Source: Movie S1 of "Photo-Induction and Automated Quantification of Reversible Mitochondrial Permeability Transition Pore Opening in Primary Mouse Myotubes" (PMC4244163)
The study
The authors grow myoblasts from mouse leg muscle (EDL), let them fuse into myotubes for 3 days, stain them with a mitochondrial dye, and combine time-lapse imaging with image processing to study the mitochondrial membrane potential.

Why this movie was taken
It is the basic example of the raw recordings. No drug treatment is mentioned. Cells were loaded with 30 nM TMRM for 25 min. TMRM (shown in grey) is a fluorescent cation that distributes between cytosol and mitochondrial matrix according to membrane potential; it was used in non-quenching mode, so a more negative matrix holds more dye. The excitation light is also the experimental stimulus. Myotubes are recognised by having several nuclei; myoblasts do not. After a title card there is a single widefield (epifluorescence) view, 40× objective. Recordings were routinely 600 images, one every 2 s with 300 ms exposure, for 20 min; whether the whole recording is shown is not stated. No clock or scale bar is visible in the frames supplied.

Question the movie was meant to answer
Does the TMRM signal in myotubes change during repeated illumination, and if so, where, when and how?

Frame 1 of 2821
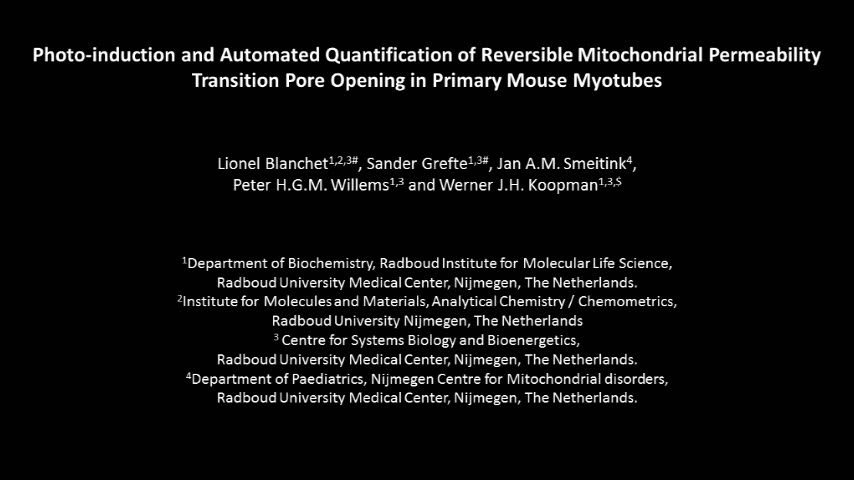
The system is the mitochondrial population of cultured mouse myotubes, the multinucleated cells that form when myoblasts fuse. In each mitochondrion, the respiratory chain pumps protons out across the inner membrane, leaving the matrix strongly negative; ATP synthase uses that gradient to make ATP, and calcium uptake depends on it. TMRM follows the same voltage: polarised mitochondria concentrate the cation, and a mitochondrion that depolarises releases it into the cytosol.

The experiment tests whether that voltage survives repeated illumination. In other cells, excited dye in the matrix generates reactive oxygen species, which, together with matrix calcium, can open the permeability transition pore. Opening makes the inner membrane leaky and collapses the potential; if the pore closes again, proton pumping can restore it and TMRM can return. Reversible losses confined to single mitochondria would fit such openings, whereas a steady fade everywhere could be bleaching or dye loss. TMRM alone reports voltage, so it cannot identify the pore.

No cells are visible yet. This frame is a title card naming the authors' conclusion, light-induced reversible pore opening, which I treat as their interpretation until the recording shows how the signal behaves. The mitochondria's starting state therefore remains unknown.

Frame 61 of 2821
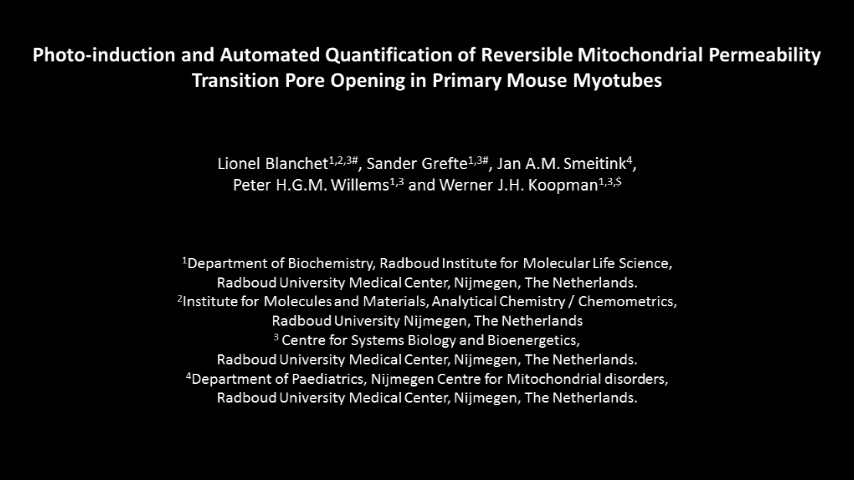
The mitochondria are still out of sight: the title card remains up unchanged, so this interval says nothing about their membrane potential, and no illumination of the cells has been recorded in it. Card frames also count toward the movie's total of 2821, so frame number cannot yet be read as time under the light.

The first view of the myotubes will therefore matter as the baseline. If their mitochondria are well polarised, TMRM should stand out in individual organelles against a dim cytosol and dark nuclei. Any later loss has to be judged against that starting state, organelle by organelle, because mitochondria already dim at the outset could be depolarised or simply out of focus in a widefield image.

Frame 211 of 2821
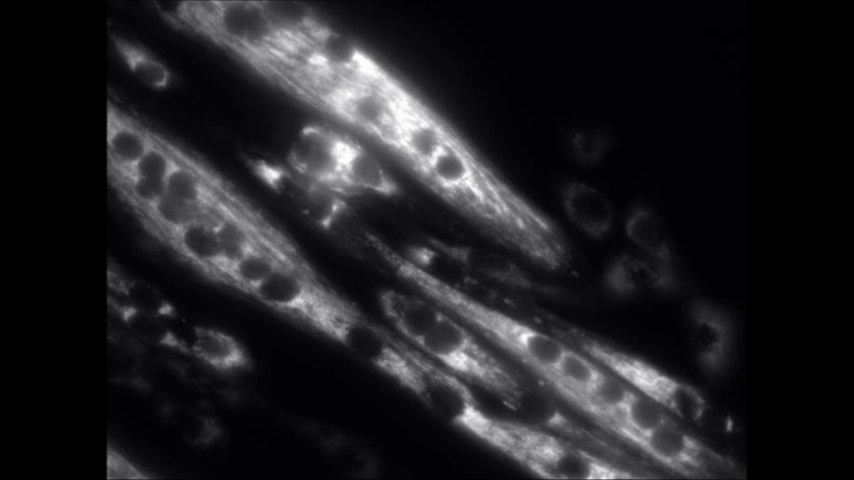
The myotubes come into view with their mitochondria holding TMRM, so respiration is keeping the matrix negative along most of each cell. Signal fills the cytoplasm around rows of dark nuclei, which lack mitochondria; those rows identify the cells as fused myotubes, while the small cells with one nucleus between them are probably unfused myoblasts.

Mitochondria run as strands parallel to the long axis, clearest toward the tapered tip of the brightest myotube, and crowd between and around nuclei. They probably follow the microtubules and forming myofibrils, which would place ATP production along the contractile apparatus. I expected separate organelles, but in the thick regions they overlap into a near-continuous signal, so brightness there reflects mitochondrial density and cell depth as well as voltage. The faint, blurred rounded cells beyond the tip may simply be out of focus.

No whole myotube has lost its signal. This is a working baseline only, since some illumination may already have occurred.

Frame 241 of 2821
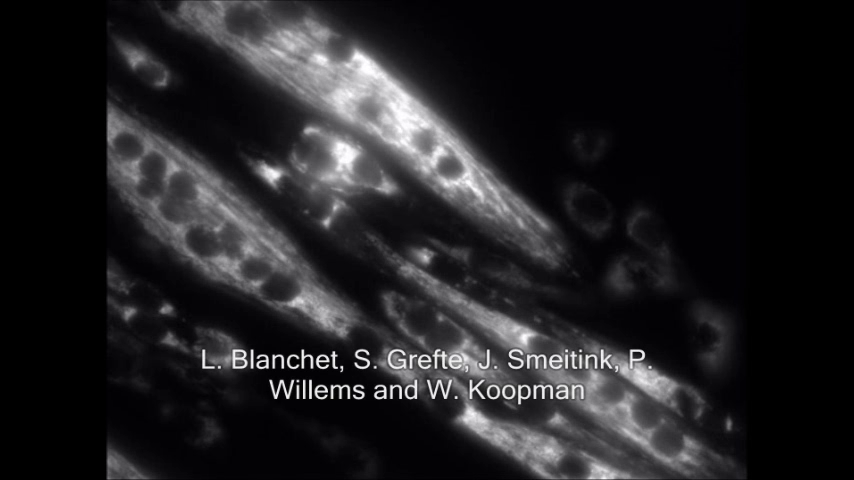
The myotubes keep their potential as whole cells, but small groups of mitochondria are already discharging. Where the neighbouring myotube narrows, just before a large nucleus, a patch smaller than a nucleus loses about a third of its TMRM between the first two or three images and stays low. A second, smaller patch between the last nuclei of the lower multinucleated myotube loses about a fifth in the same way. Mitochondria around each patch keep their dye, so bleaching or a focus change, which would act everywhere, does not explain so abrupt and confined a loss. Local depolarisation does, and pore opening is one possible cause.

One flank of the brightest myotube also dims, but over many frames and without a sharp edge. That could be bleaching, a small loss of dye or mild depolarisation, and TMRM alone cannot separate these. A small round gap near the discharged patch was there at the start, so it is probably a vacuole or a space without mitochondria.

The nuclei and cell outlines stay in place, so the cells are not visibly contracting or rounding up. By the end a caption hides part of the lower myotubes, whose potential cannot be judged there.

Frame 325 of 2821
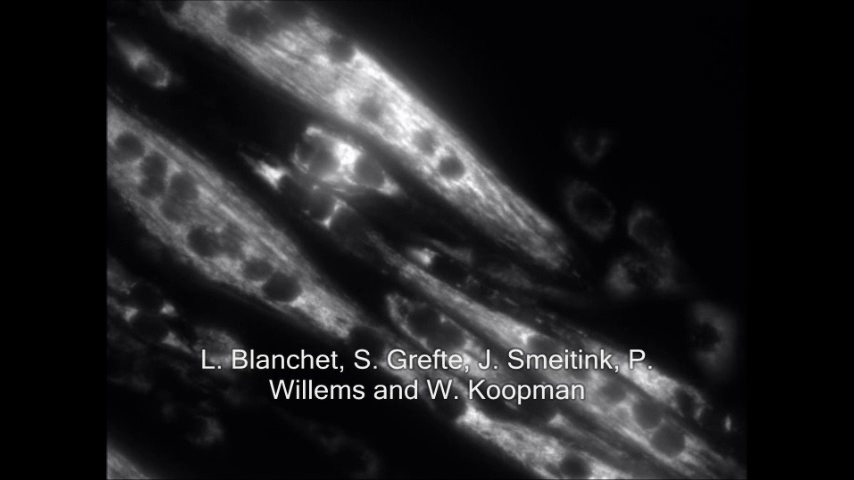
Small groups of mitochondria discharge abruptly in the long myotube, and one group refills. Near frame 256, beyond the large nuclei of its thin part, mitochondria lose about a quarter of their TMRM within an image or two, then more, and are still low at the end. Near 276, where the cell narrows, a smaller patch loses about a sixth at once and regains almost all of it within some 30 movie frames, roughly 15 s if images were taken every 2 s. Another small patch, in the wide part, drops by about a fifth at the same time and stays low.

The refilled patch returns in place while its neighbours barely change, so respiration has probably rebuilt a voltage that a brief leak had collapsed. Reversible pore opening would do this; TMRM cannot say which channel opened. A small refocus near 301 sharpens many cells together, but it comes after these losses and does not explain them.

Elsewhere the strands and perinuclear clusters, including those of the small cells between the myotubes, stay loaded and dim only slightly. The nuclei do not visibly brighten, as they might if far more dye had spilled. Whatever the light is doing, it acts on a few organelles at a time.

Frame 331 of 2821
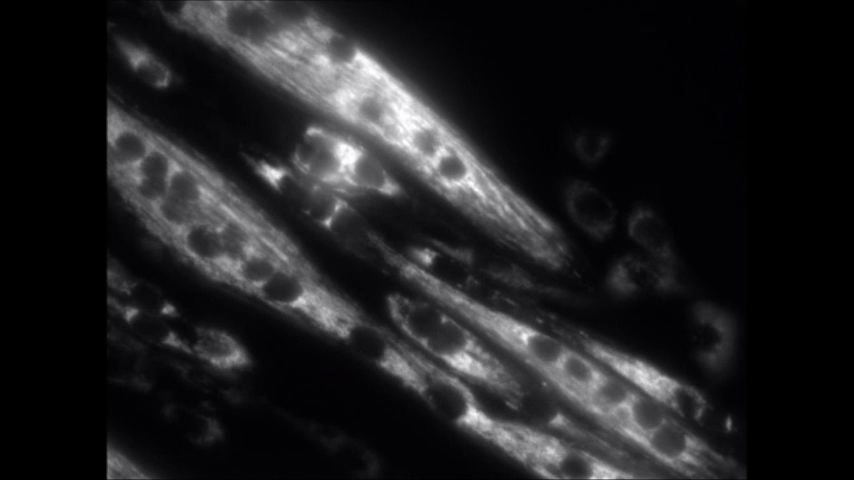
The mitochondria keep their potential over most of each cell in these few frames. With the caption gone the lower cells can be judged too: they hold TMRM in lengthwise strands and around their nuclei, so polarisation is shared by all the well-focused myotubes. The patch of the long myotube that discharged beyond its large nuclei is still low, so that loss outlasts this interval. A discharge that began and ended under the caption would have been missed.

The view also shows that the long myotube does not end where it narrows. It continues as a thin stretch toward the edge of the field, its signal broken by large, smooth, round dark bodies nearly as wide as the cell. They are probably nuclei pushing mitochondria aside, because their size and outline match the other nuclei, so these breaks need not mean lost voltage.

Beside it, a short spindle-shaped cell appears to contain two adjoining nuclei ringed by polarised mitochondria. It may be a young myotube, so my label of myoblasts for the small cells between the myotubes was too broad.

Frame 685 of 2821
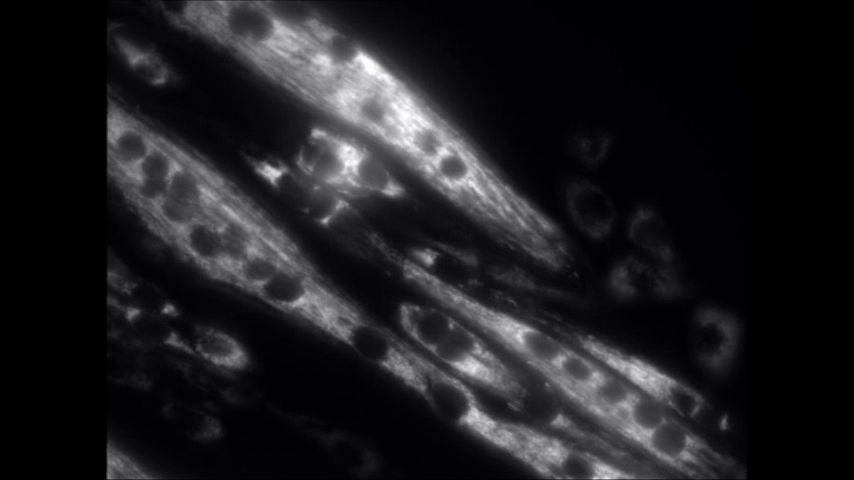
Patches of mitochondria discharge and refill in several myotubes. The clearest is among the nuclei in the wide part of the long myotube. Near frame 516 a group smaller than a nucleus loses about a third of its TMRM within a few images, exposing separate bright organelles between dark ones, stays low for about 100 frames, then climbs back most of the way. A patch where that cell narrows falls by about a quarter near 511 and recovers by about 630; one on the flank of the brightest myotube falls by nearly a fifth near 596 and is still low. The patch lost at the narrowing since the first images also refills, near 361. A fast loss, a flat floor and a slower return in place fit a leak that opens and closes while respiration recharges the matrix, as pore opening would.

The narrow myotube behaves differently. Its tapered end was already dim, with a sharp border; just along that border TMRM falls gradually by a quarter to a third while the cell body loses less than a tenth. Slow depolarisation, thinning or movement of the tip could cause it.

The short binucleate cell slides lengthwise, away from that end, by about a quarter of a nuclear diameter. Repeated small refocusing sharpens or softens all cells together and is not a voltage response.

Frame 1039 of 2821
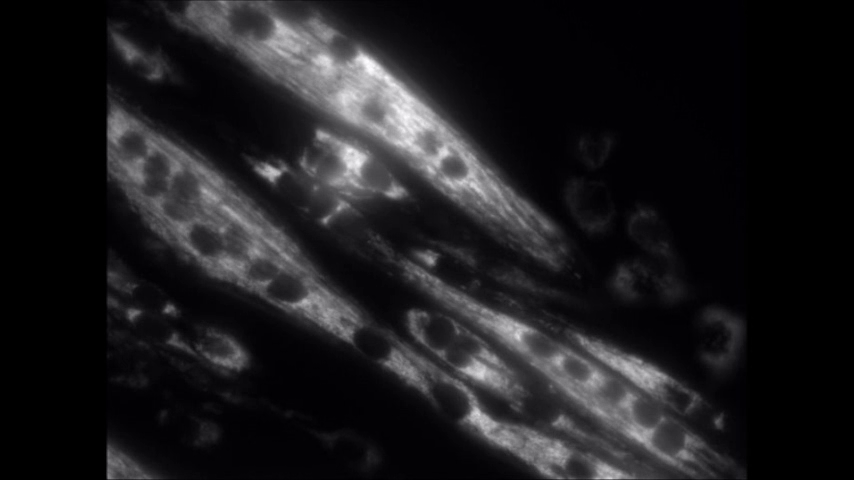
Groups of mitochondria keep discharging while each cell as a whole stays polarised. Between two nuclei in the wide part of the long myotube, a patch loses about a quarter of its TMRM from near frame 926 and is beginning to refill at the end. Along the edge of the slender cell beside the narrow myotube, a patch drops by about a fifth near 901 and recovers fully by about 1020, about a minute later if images were taken every 2 s. Another, beyond the second large nucleus of the long myotube, falls near 1016 and has not yet returned. The two returns show that respiration can recharge these organelles, so the leak was temporary.

The narrow myotube's tapered end does not regain its dye. TMRM just along its border falls a little further, and in the later part of the interval the sharp edge softens into a gradual fade. Mitochondria just inside the edge may be losing voltage, or the strands may be shifting.

Myotube bodies dim by a few per cent in total, as slow bleaching, dye loss or mild depolarisation would produce. The binucleate cell keeps creeping lengthwise in the same direction with its mitochondria loaded, and its slender neighbour draws its nucleus slightly the other way.

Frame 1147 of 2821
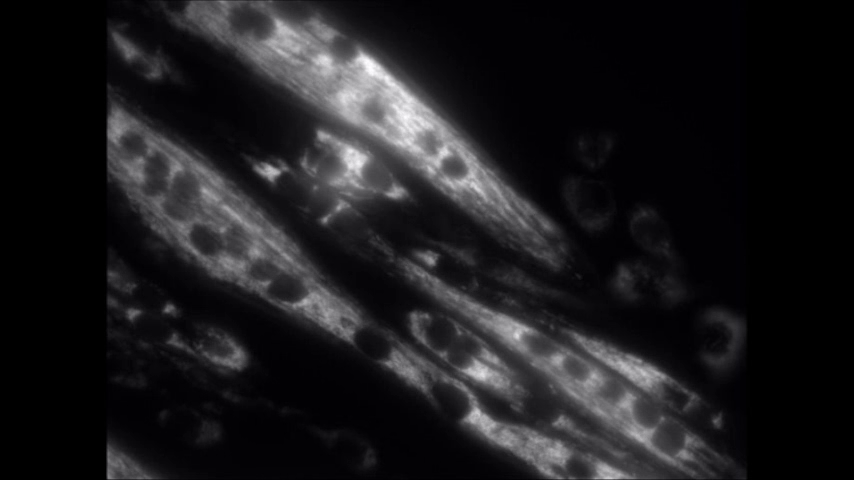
Small groups of mitochondria lose potential in this short interval too, without any whole stretch of myotube discharging. Near frame 1136, patches in the slender cell and around nuclei of the adjoining narrow myotube drop by roughly an eighth within one or two images and are still low at the end. The step is small, but it is abrupt and confined, unlike the slow fade around it, so local depolarisation is the better reading. In thick cytoplasm a complete discharge of a few organelles can look partial, because light from polarised mitochondria above and below still reaches the same spot. Strands elsewhere keep their dye, so proton pumping is still offsetting the leak in most organelles.

The narrow myotube's tapered end stays dim and the gradual fade into polarised mitochondria holds its place, so that loss is neither spreading nor reversing.

A small round gap becomes clearer in the long myotube where it narrows, next to a large nucleus. It has kept its place since the first images, so a vacuole is likely. The binucleate cell has nearly stopped creeping, with its mitochondria still loaded.

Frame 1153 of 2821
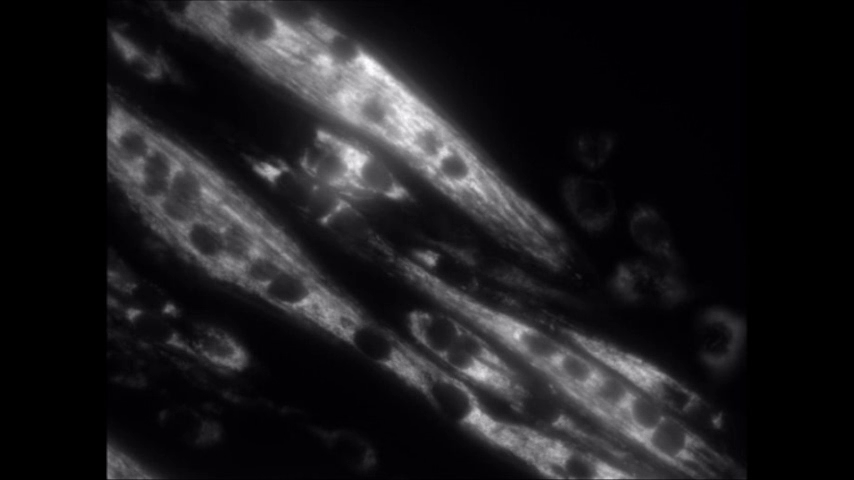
The mitochondria hold their state across these few frames. TMRM stays in the lengthwise strands and between the nuclei of every myotube in focus, and no new patch discharges. The patch that has just lost dye in the slender cell is still low, so its leak outlasts the interval or its voltage has not been rebuilt.

A slightly darker spot beside the large nucleus in the thin part of the long myotube is too faint to call a depolarisation, and the focus is about to be adjusted here, which would change such detail in every cell. The round gap where that myotube narrows does not refill, the dim tip of the narrow myotube is unchanged, and the binucleate cell stays in place with its mitochondria loaded.

The interval is too short to test slow bleaching or a gradual loss of potential; it shows only that no abrupt, widespread collapse occurred.

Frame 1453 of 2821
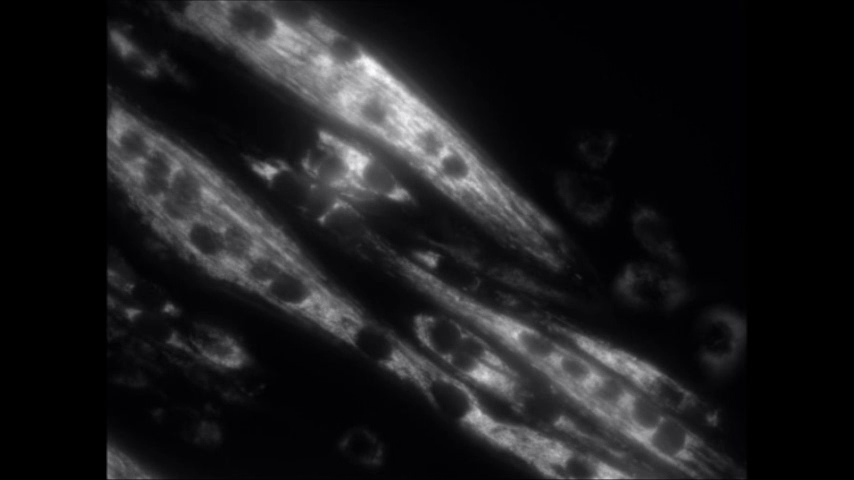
Abrupt, patchy depolarisation continues in several cells while their bodies stay polarised. In the narrow myotube, mitochondria ahead of its first nucleus lose about a quarter of their TMRM near frame 1271, sit at a flat level for about 90 frames, then refill completely by about 1410. Strands beyond its last nucleus lose a third near 1311 and have largely returned. Near the tip of the brightest myotube a patch falls by almost half close to 1391, and between the two large nuclei in the thin part of the long myotube another loses about 40% near 1421; both are still low at the end. Fast loss, a plateau and refilling in place fit reversible leak opening better than bleaching, which could not reverse.

The focus is adjusted once at the start and then drifts, altering fine detail everywhere, but not one patch at a time. The round gap in the long myotube remains visible, as a vacuole would. The narrow myotube's tapered end stays dim.

A faint, stretched cell below the long myotube loses its thin extension early in the interval and becomes a compact ring of mitochondria around a dark centre, probably its nucleus. It has probably lost adhesion while keeping some potential. Light injury is possible, but so is ordinary motility.

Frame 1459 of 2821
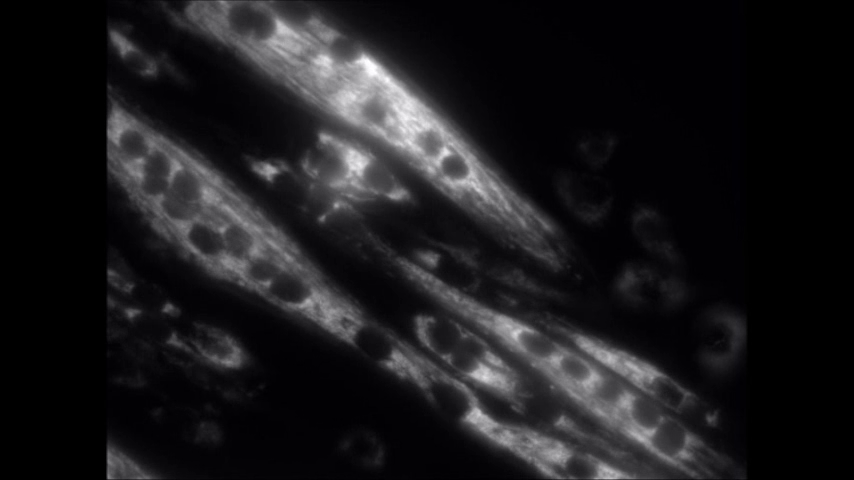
The mitochondria keep their state, and the sudden change across the culture is a focus shift rather than a voltage response. Within a few frames, nuclei in several myotubes sharpen together, most clearly the row in the long myotube and an adjoining pair in the brightest one, while the rounded cell at the edge of the field blurs. Nuclei cannot shed mitochondria from their outlines in separate cells at once; the focal plane has moved to a level where they are less veiled by out-of-focus mitochondria. Their darker interiors therefore do not show dye leaving the nucleoplasm.

The shift is a useful test of the local losses. The discharged patch between the two large nuclei of the long myotube stays dim through it, so that loss does not depend on the focal plane. The tapered end of the narrow myotube also stays dim, which slightly weakens focus as the explanation there and leaves depolarisation or thinning. Fine detail before and after this shift should not be compared organelle by organelle.

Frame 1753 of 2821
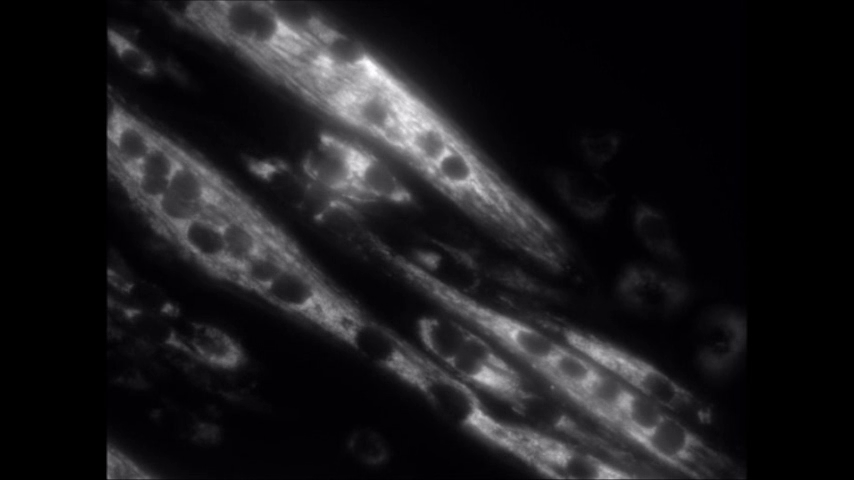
Mitochondria that had discharged regain their potential, and new groups discharge. The patch between the two large nuclei of the long myotube, dark for about 90 frames, refills in place by about 1540, and the one near the tip of the brightest myotube regains most of its TMRM. Between nuclei in the wide part of the long myotube a patch falls by about a quarter near 1516 and climbs most of the way back over some 200 frames; near its lower edge another drops by a fifth near 1701 and is still low. Loss takes an image or two and return takes longer, as expected if a leak opens suddenly and respiration then recharges the matrix. The leak's identity stays unknown.

A further refocus near 1726 alters detail in every cell at once. The narrow myotube's tapered end does not recover, and the cells as a whole dim slightly.

The binucleate cell creeps a little further in its earlier direction, while the slender cell on the other side of the narrow myotube draws its nucleus and far tip back the opposite way, by about a quarter of a nuclear diameter. Opposite movements in neighbours argue against stage drift; each cell is probably adjusting its own adhesions and cortex.

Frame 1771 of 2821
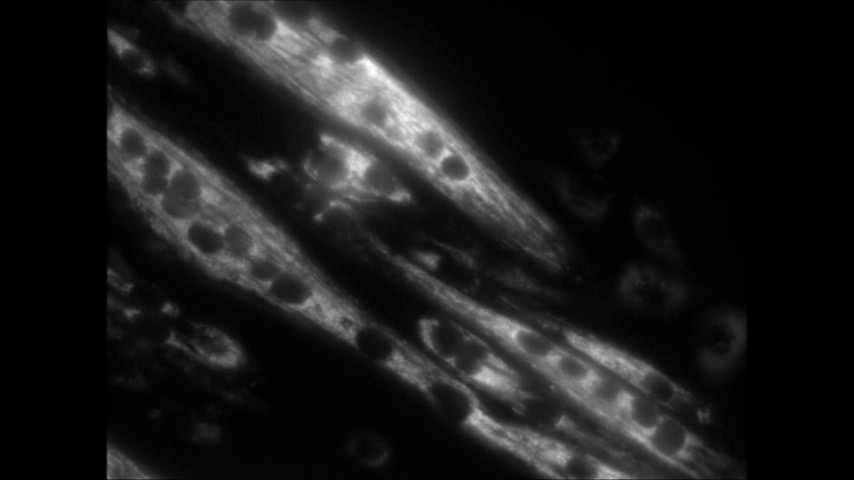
Most mitochondria keep their potential across this short interval, but a new patch discharges. By frame 1771 a small group just beyond the second large nucleus of the long myotube dims abruptly, while the patch lost earlier near the lower edge of that cell's wide part has not yet refilled. Neighbouring strands keep their dye, so the leak remains a matter of a few organelles at a time.

A brief excursion of the focus, over by the end, flickers fine detail throughout the field. The slight faintness of the remnant strands at the dim, tapered end of the narrow myotube is no larger than this, so I would not call it further depolarisation. These mitochondria still show no regain of dye, while those further along the same cell remain loaded.

The cells hold their positions, so the slow creeping seen earlier is too small to detect here. There is no abrupt, shared collapse.

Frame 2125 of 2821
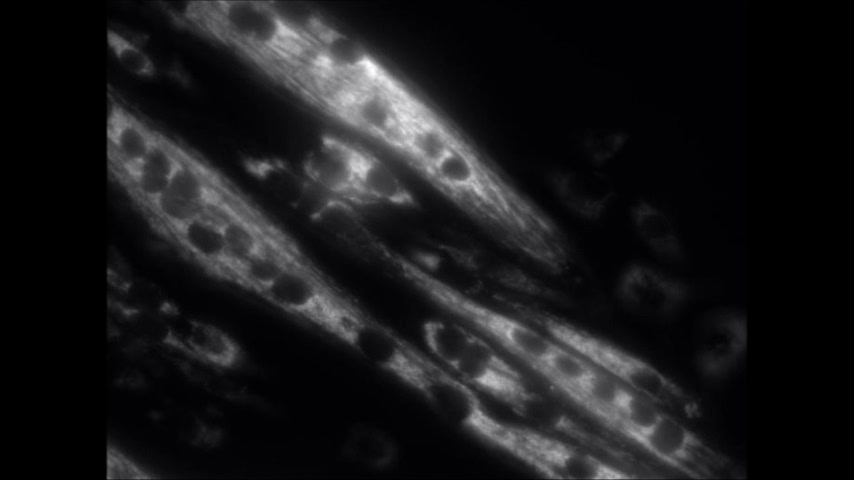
Patchy discharge and recharge of mitochondria becomes more frequent, most of all in the long myotube. Along its lower edge near frame 1976 a patch loses about a third of its TMRM and regains most of it by about 2100. Beyond its second large nucleus another fades by a quarter over a few images near 1991, bottoms out, and is fully loaded again by about 2100. Strands at the far end of the narrow myotube drop by about a third near 2031 and start to refill at the end. Nearly all the losses I can follow here reverse, typically half a minute to a minute later if images were taken every 2 s. More light-driven oxidative stress could open leaks more often, though improved focus could also make them easier to see.

At the narrow myotube's failing end, strands just inside the dim tip look fainter and more granular, without refilling. Thinning, depolarisation or focus could each explain it.

The slender cell keeps drawing back its nucleus and far tip, while the binucleate cell creeps slightly the opposite way. Inside the narrow myotube, nuclei shift toward the dim tip, those nearest it moving most. In Drosophila muscle, kinesin-1 and dynein position nuclei (PMC4270490); that is possible here, as is cortical pull.

